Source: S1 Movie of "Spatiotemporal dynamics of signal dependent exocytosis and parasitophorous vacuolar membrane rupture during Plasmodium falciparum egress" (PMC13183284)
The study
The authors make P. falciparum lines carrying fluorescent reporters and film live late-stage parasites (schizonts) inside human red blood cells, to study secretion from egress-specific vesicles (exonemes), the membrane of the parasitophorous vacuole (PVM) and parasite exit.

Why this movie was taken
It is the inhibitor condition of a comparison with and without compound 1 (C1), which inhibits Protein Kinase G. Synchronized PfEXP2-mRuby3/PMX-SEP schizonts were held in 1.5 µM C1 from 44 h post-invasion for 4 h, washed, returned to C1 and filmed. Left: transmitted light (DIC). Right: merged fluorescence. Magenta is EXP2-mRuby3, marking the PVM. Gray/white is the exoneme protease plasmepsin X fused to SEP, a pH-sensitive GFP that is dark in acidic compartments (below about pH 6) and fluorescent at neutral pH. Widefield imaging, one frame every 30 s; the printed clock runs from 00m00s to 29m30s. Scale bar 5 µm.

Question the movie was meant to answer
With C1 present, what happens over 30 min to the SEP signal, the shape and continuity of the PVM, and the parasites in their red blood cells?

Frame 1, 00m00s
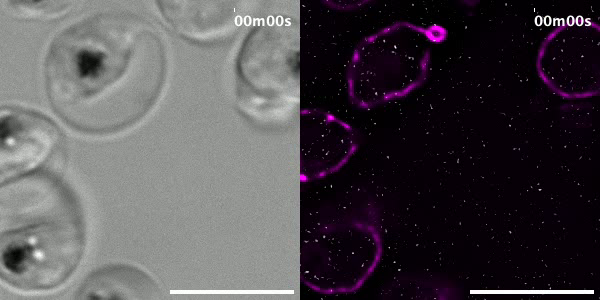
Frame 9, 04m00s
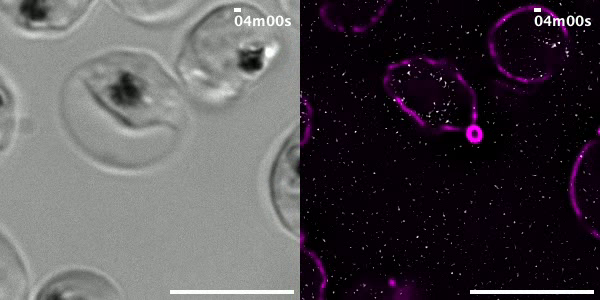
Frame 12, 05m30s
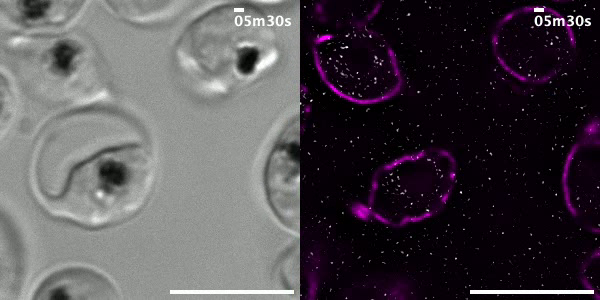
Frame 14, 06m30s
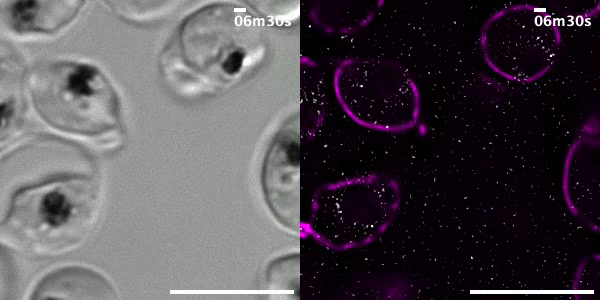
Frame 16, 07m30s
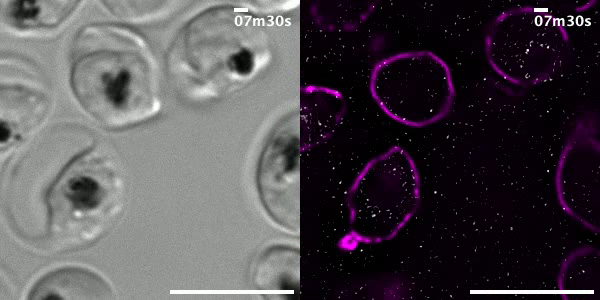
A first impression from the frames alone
EXP2-rich PVM extensions sit where the host red cell is pointed or where the vacuole meets the host membrane, in at least five cells. Seen: the central cell's loop sits at the tapered vacuole end that reaches toward the red cell edge (frames 6-9, 18). The incoming cell has EXP2 accumulations near both poles of its lens-shaped host (frames 17, 24, 49). The teardrop cell has one at its tail tip (frames 31-41), and the folded cell has an EXP2 spot at its pointed tip (frames 38-45). Inference: the extensions may tether the vacuole to the host membrane or skeleton and help set host shape. Alternatively, host folds may give loose PVM a place to collect. PVM extensions are known in infected red cells, but the background does not explain this match with host corners, and prolonged arrest could exaggerate it.

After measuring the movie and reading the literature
Malaria vacuole outgrowths near red-cell tips
In three of five red cells examined in one drug-arrest movie, bright outgrowths of the membrane around the malaria parasite lay near pointed host-cell tips, while in the other two they lay where parasite and host membranes part; whether they shape the host cell is untested.

What cannot be settled comes first: this movie has no red-cell membrane label, z-stack or mechanical test, and no opened movie is of cells I could confirm as never inhibited. Whether the vacuole shapes the host is therefore untested.

Malaria schizonts live in a vacuole whose membrane (PVM) is marked by EXP2. The first reader saw EXP2-rich outgrowths at pointed parts of at least five red cells. The outgrowths are real in five of five, including a bulb with a dark centre in the central cell. The match to host points holds in three of five. In those three, twelve blobs lay 1-20 degrees from the nearest corner, against 45 or 90 by chance, and 4-20 px from it. Corners were placed by eye in selected frames, after automatic outlines failed.

Evidence against a general rule is also there. Three of fifteen hand-placed corners had no blob. The folded host stays pointed in frames 49 and 54 but no bright spot passed threshold there. The central host is nearly round; its bleb sits near the tapered vacuole pole, about 20 degrees from the PVM long axis on average in twelve early frames, in the wedge where PVM and host edge part. The right-edge spot is also at a wedge.

The incoming cell's PVM alternates between round and lens profiles, and EXP2 outside the ring is generally weaker in round frames (52-94 in nine frames; 83-242 in the other 24). I infer a flattened cell turning, but the measure can include the outgrowth itself and several frames disagree; DIC brightness gave no correlation. It supports passive packing of loose membrane into host folds only weakly.

Of five other movies, one gives weak support (S7, ML10), two do not (S2 has spots at round rims; S3 an angular PVM without a bulb), and two could not be tested. Fig S2A shows stalked bulbs under ML10, one along a pointed host tongue for 900 s.

The paper displays this movie as Fig 2B and calls the PVM only irregular and intact. Several other figures were not opened. The nearest opened paper, PMC5007283, describes EXP2-positive loops from the P. falciparum PVM; P. berghei tubules are similar. What is left as new is position: near host tips in three cells and wedges in two, of one movie. I call it a new case of a known kind, most likely passive. A z-stack with a host-membrane label in never-inhibited schizonts would decide.

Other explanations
(1) Outgrowths tether the vacuole to host membrane/skeleton and help shape the host, about 12%. For: tip location in 3 cells; the central bleb keeps near one vacuole pole as the cell turns. Against: no membrane or spectrin label, no mechanical test, gaps of 4-20 px, a large bleb in a round host, 3 of 15 corners empty and a folded host that stays pointed with no bright blob in frames 49 and 54. (2) Prolonged PKG block creates or exaggerates them, about 15% as main cause. For: many in C1 and ML10 images. Against: EXP2 spots also after C1 removal, but those cells had 4 h of C1, so no never-inhibited control was seen. (3) Projection, focus, saturation or motion between channels, about 13%. For: bars look detached and change by frame (18, 24, 26). Against: the central ring with a dark lumen recurs in many frames and in Fig 2B.

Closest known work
Nearest opened: PMC5007283 (passages): in P. falciparum the TVN is most often a loop protruding from the PVM, EXP1/EXP2 positive, possibly a lipid reserve. Same: EXP2-positive loop continuous with the PVM. Left as new: its place near host tips or vacuole-host wedges in late schizonts, in this one movie. PMC4518229 (passages): P. berghei EXP2/HSP101 PV tubules, loops and vesicles, motile, mainly trophozoites and declining in schizonts; no link to host corners in the passages read. PMC11937545 (passages): 3D live imaging of infected red cells; no such result in the passages. Not opened: PMC11731718 (abstract), PV rounding before egress; PMC9441640 (listing), gametocyte exo-membrane pouches.

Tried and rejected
Automatic red-cell outlines failed twice: red-cell interior is as flat as background and touching cells merge, so corners were placed by eye. A check cropped off the right side of the central cell, so its host contact was judged from a check. DIC brightness as a sign of a folded host did not correlate. The non-roundness index is partly circular and is not used as proof of rotation. No angle measurement was made in the other movies. Literature searches found no paper matching PVM extensions to host corners; they cover PMC titles and abstracts only.

